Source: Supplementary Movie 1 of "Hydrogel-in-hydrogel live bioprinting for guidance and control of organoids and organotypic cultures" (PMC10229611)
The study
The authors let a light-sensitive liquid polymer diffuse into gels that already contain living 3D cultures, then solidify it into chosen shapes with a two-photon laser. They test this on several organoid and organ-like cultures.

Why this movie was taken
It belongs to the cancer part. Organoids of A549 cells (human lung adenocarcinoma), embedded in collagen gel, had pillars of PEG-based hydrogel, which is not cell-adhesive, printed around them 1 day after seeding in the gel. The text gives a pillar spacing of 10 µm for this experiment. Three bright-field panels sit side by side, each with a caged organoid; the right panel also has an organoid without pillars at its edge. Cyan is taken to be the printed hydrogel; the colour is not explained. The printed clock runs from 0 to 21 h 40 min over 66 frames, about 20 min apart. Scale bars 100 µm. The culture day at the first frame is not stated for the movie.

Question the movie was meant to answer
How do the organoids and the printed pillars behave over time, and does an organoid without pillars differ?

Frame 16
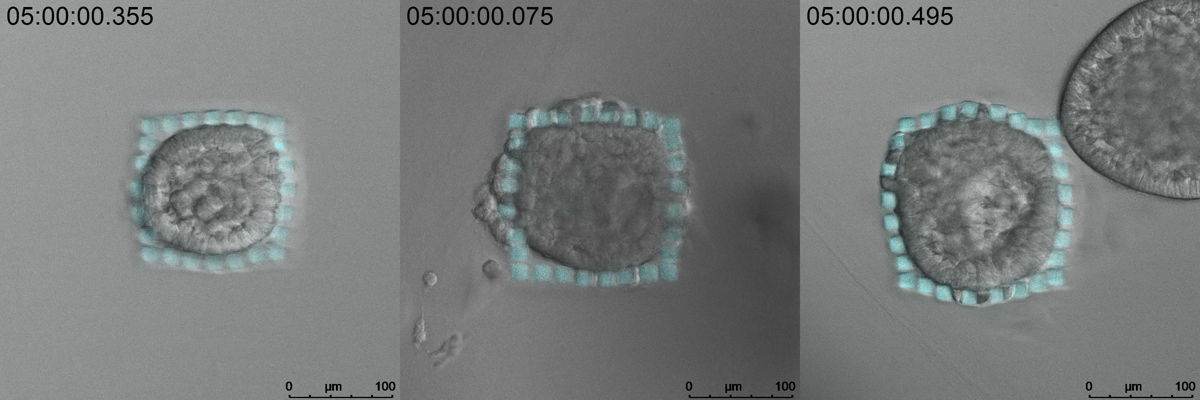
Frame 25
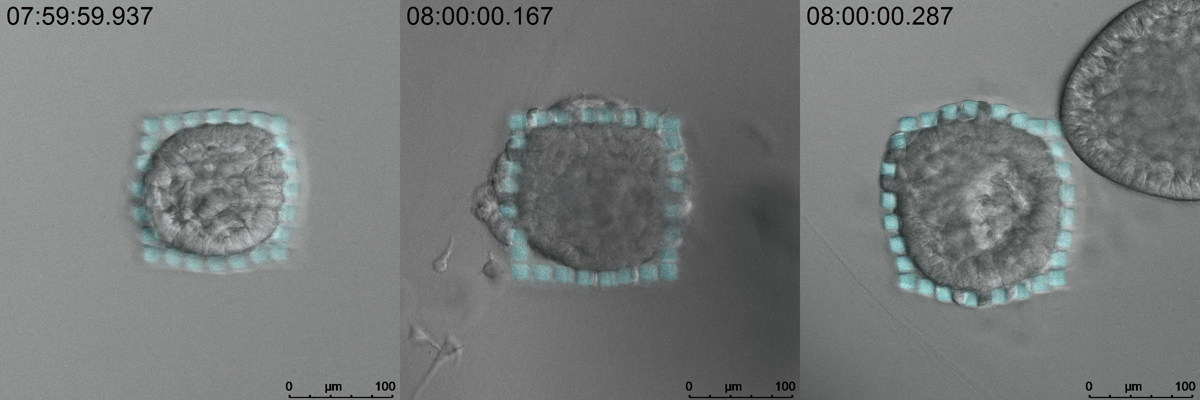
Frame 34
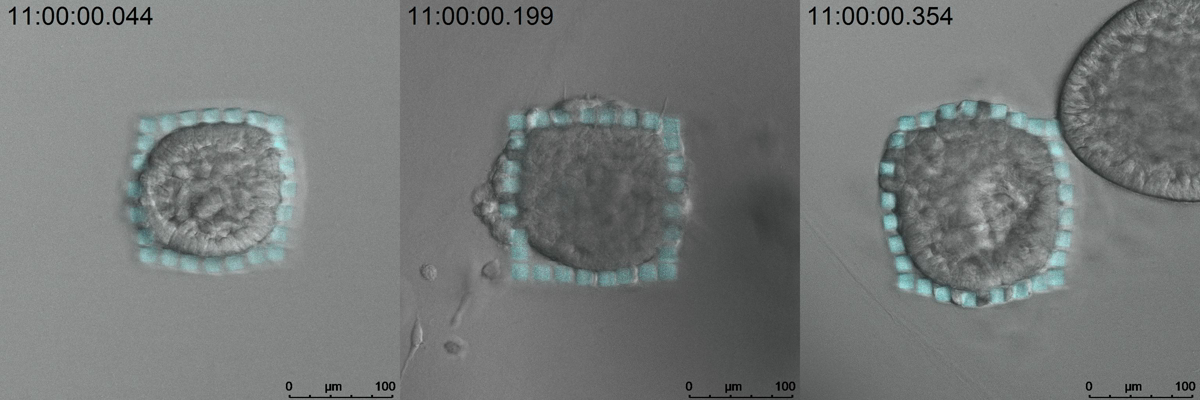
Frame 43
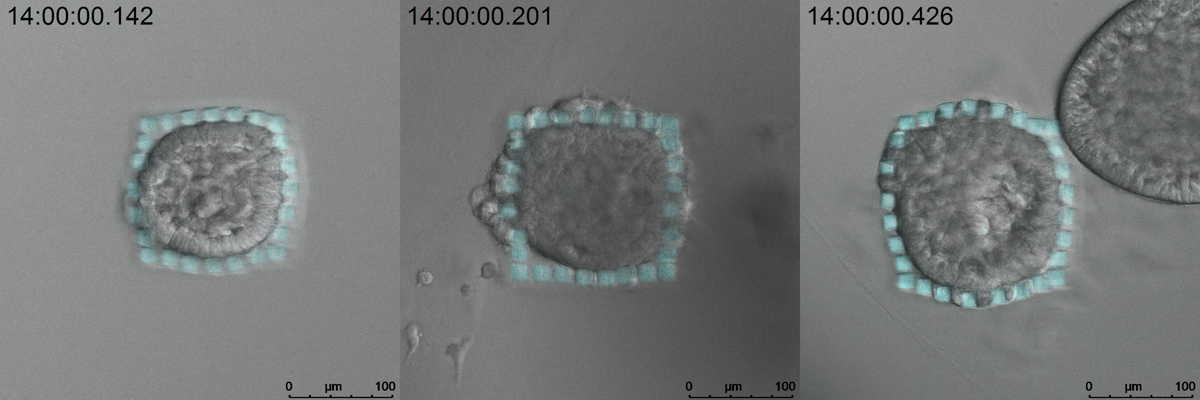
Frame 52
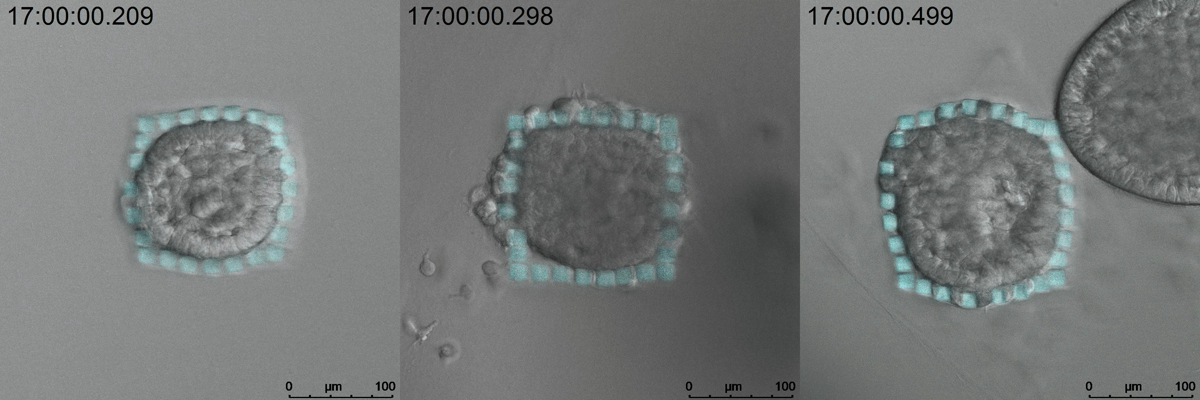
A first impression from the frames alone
A small rod-shaped body leaves a lobed cell, travels about 50 µm toward the cage-corner cell, then stops and rounds. Seen: at 8:40-9:00 the lower cell is a cluster of dark lobes. From 9:40 a long rod extends from it toward the cage. By 11:00 a gap separates the rod from the cell body. By about 12:20 the rod is a compact body near the corner cell, roughly 50 µm from the lobed cluster by the scale bar. It stays near there to the end and looks smaller than the corner cell. This looks like the largest directed displacement in the movie, and it weakens my notes' view that no outside cell makes sustained progress. Inference: the lobes may be blebbing during cytokinesis, followed by one daughter moving off while the other stays. It could also be a migrating fragment without a nucleus, or a cell rising from another depth. The arrest near another cell or the cage is unexplained.

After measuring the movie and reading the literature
One cancer cell appears to become two
In the collagen beside a printed cage, a cancer cell draws out a rod that breaks away, moves about 55 µm and becomes a second small body that stays active for about nine hours, probably a daughter or partner cell, though no nuclear label shows which.

No test in this movie can show whether either body has a nucleus or whether the cell divided; that needs a nuclear label, depth and faster sampling. What follows rests on one event in bright field.

Beside the lower outer corner of the middle cage an isolated cell becomes lobed at frames 26-28, then draws out a rod. The rod is sharp and unbroken from the cell to its tip in 5 of 5 frames, 29-33, while the tip moves from about 27 to 58 µm along the path. At frame 34 a gap opens, and the rear follows to about 54 µm by frame 38, roughly 25 µm/h. The resulting body lies 54-59 µm from the lower cell, hardly moves for about nine hours, and still puts out protrusions. Drift, repeated frames and a focus step do not explain this.

The strongest rival was that a neighbour at another depth came into focus, because a blurred patch already lay at the end point. In my first version I favoured it. The change in the patch is real: in frames 39-50 only 1 of 110 control areas changes as much. But by frames 58-66 it is no longer unusual (9 of 110), and from frame 34-35 the patch moves up and left and is visible together with the sharp body. Two objects seen at once are unlikely to be one cell. I now give this rival about 20%, since the patch may hold several objects.

The best reading, about 60%, is that the lower object separated into two live bodies, either by division or as two adhering cells parting. Both isolated cells present at frame 1 beside this cage, leaving out the corner cell, resolve into two (2 of 2). Against division, no mitotic sphere precedes either split (0 of 2), the lobes are not specific because they occur at frames 9-17 without separation, the bodies are unequal, and the lower cell's dark area falls little. A fragment without a nucleus, about 15%, would be the interesting case and is not excluded.

Two of the first reader's additions fail: the displacement is not clearly the largest, as the upper-left rod ends about 60 µm from its start, and no contact accompanies the stop.

The source passages, Fig. 3 and the supplements do not treat these outside cells. Elongated division of other cancer lines in collagen is published (PMC4872764), and protrusions of this length and speed are too (PMC10605924). What remains is one unlabelled A549 case, probably ordinary.

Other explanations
1. A cell from another depth came into focus (about 20%). FOR: a blurred patch at the end point before the event; its ring brightens by 2.57 grey levels in f39-50, reached by only 1 of 110 shifted control areas; the rod tip runs into it in f31-34. AGAINST: the patch and the body are seen together and the patch moves off; by f58-66 the change is 1.68, reached by 9 of 110 controls; the rod is in focus from the lower cell upward. Not excluded, since the patch may contain more than one object.
2. Fragment without a nucleus (about 15%). FOR: smaller core, thin rod, no sphere before it, small loss of area in the lower cell. AGAINST: core about half or more of the lower cell's, protrusive for about 9 h. No nuclei can be read.
3. Drift, focus step or splice (under 5%): checks.
Arrest by the corner cell, stiffness or gel density is untested; no contact is visible.

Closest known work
Nearest: PMC4872764 (opened, passages). HT1080 and MDA-MB-231 cells in 3D collagen often divide while elongated and mostly withdraw protrusions first. Same: protrusions drawn in, then two bodies along one axis, without a full sphere. Differs: labelled nuclei, many cells, other lines. Left as new: only one unlabelled A549 case.
PMC10605924 (opened, passages): cancer-spheroid protrusions of 30-100 µm moving at 21-25 µm/h. Similar length and speed; differs in being 2-4 µm wide, at a basement membrane, and remaining part of the cell.
PMC6342997 (opened, passages): A549 and Panc-1 cells on fibroblast protrusions; no fibroblasts here.
PMC8378843 (A549 spheroid migration) and PMC2645504 (model of cell fragmentation): not opened.
Searches for cancer-cell fragments without a nucleus in collagen gave no direct match.

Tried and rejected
My own first reading, that the blurred patch was the body coming into focus, was demoted from about 50% to about 20% after checks.
The earlier patch statistics (+3.0 grey levels against -0.7 and +0.35 in two controls) rested on two controls and partly on frames where the patch drifts back; replaced by 110 controls.
Gaussian fits of the patch (narrow sigma 9-13 px early, 4-6 px in f31-34) often hit their bounds, and the narrowing may include the rod's blurred tip; not used.
Segmentation of whole cells merged cells with cage shading; used only for isolated centroids. Dark area changes with shape and focus and is weak evidence on mass. Half-widths were noisy.
Left cell, sphere at f41 and two lobes at f42: possible division, not used as proof; it also becomes a sphere in f27-28 without splitting.

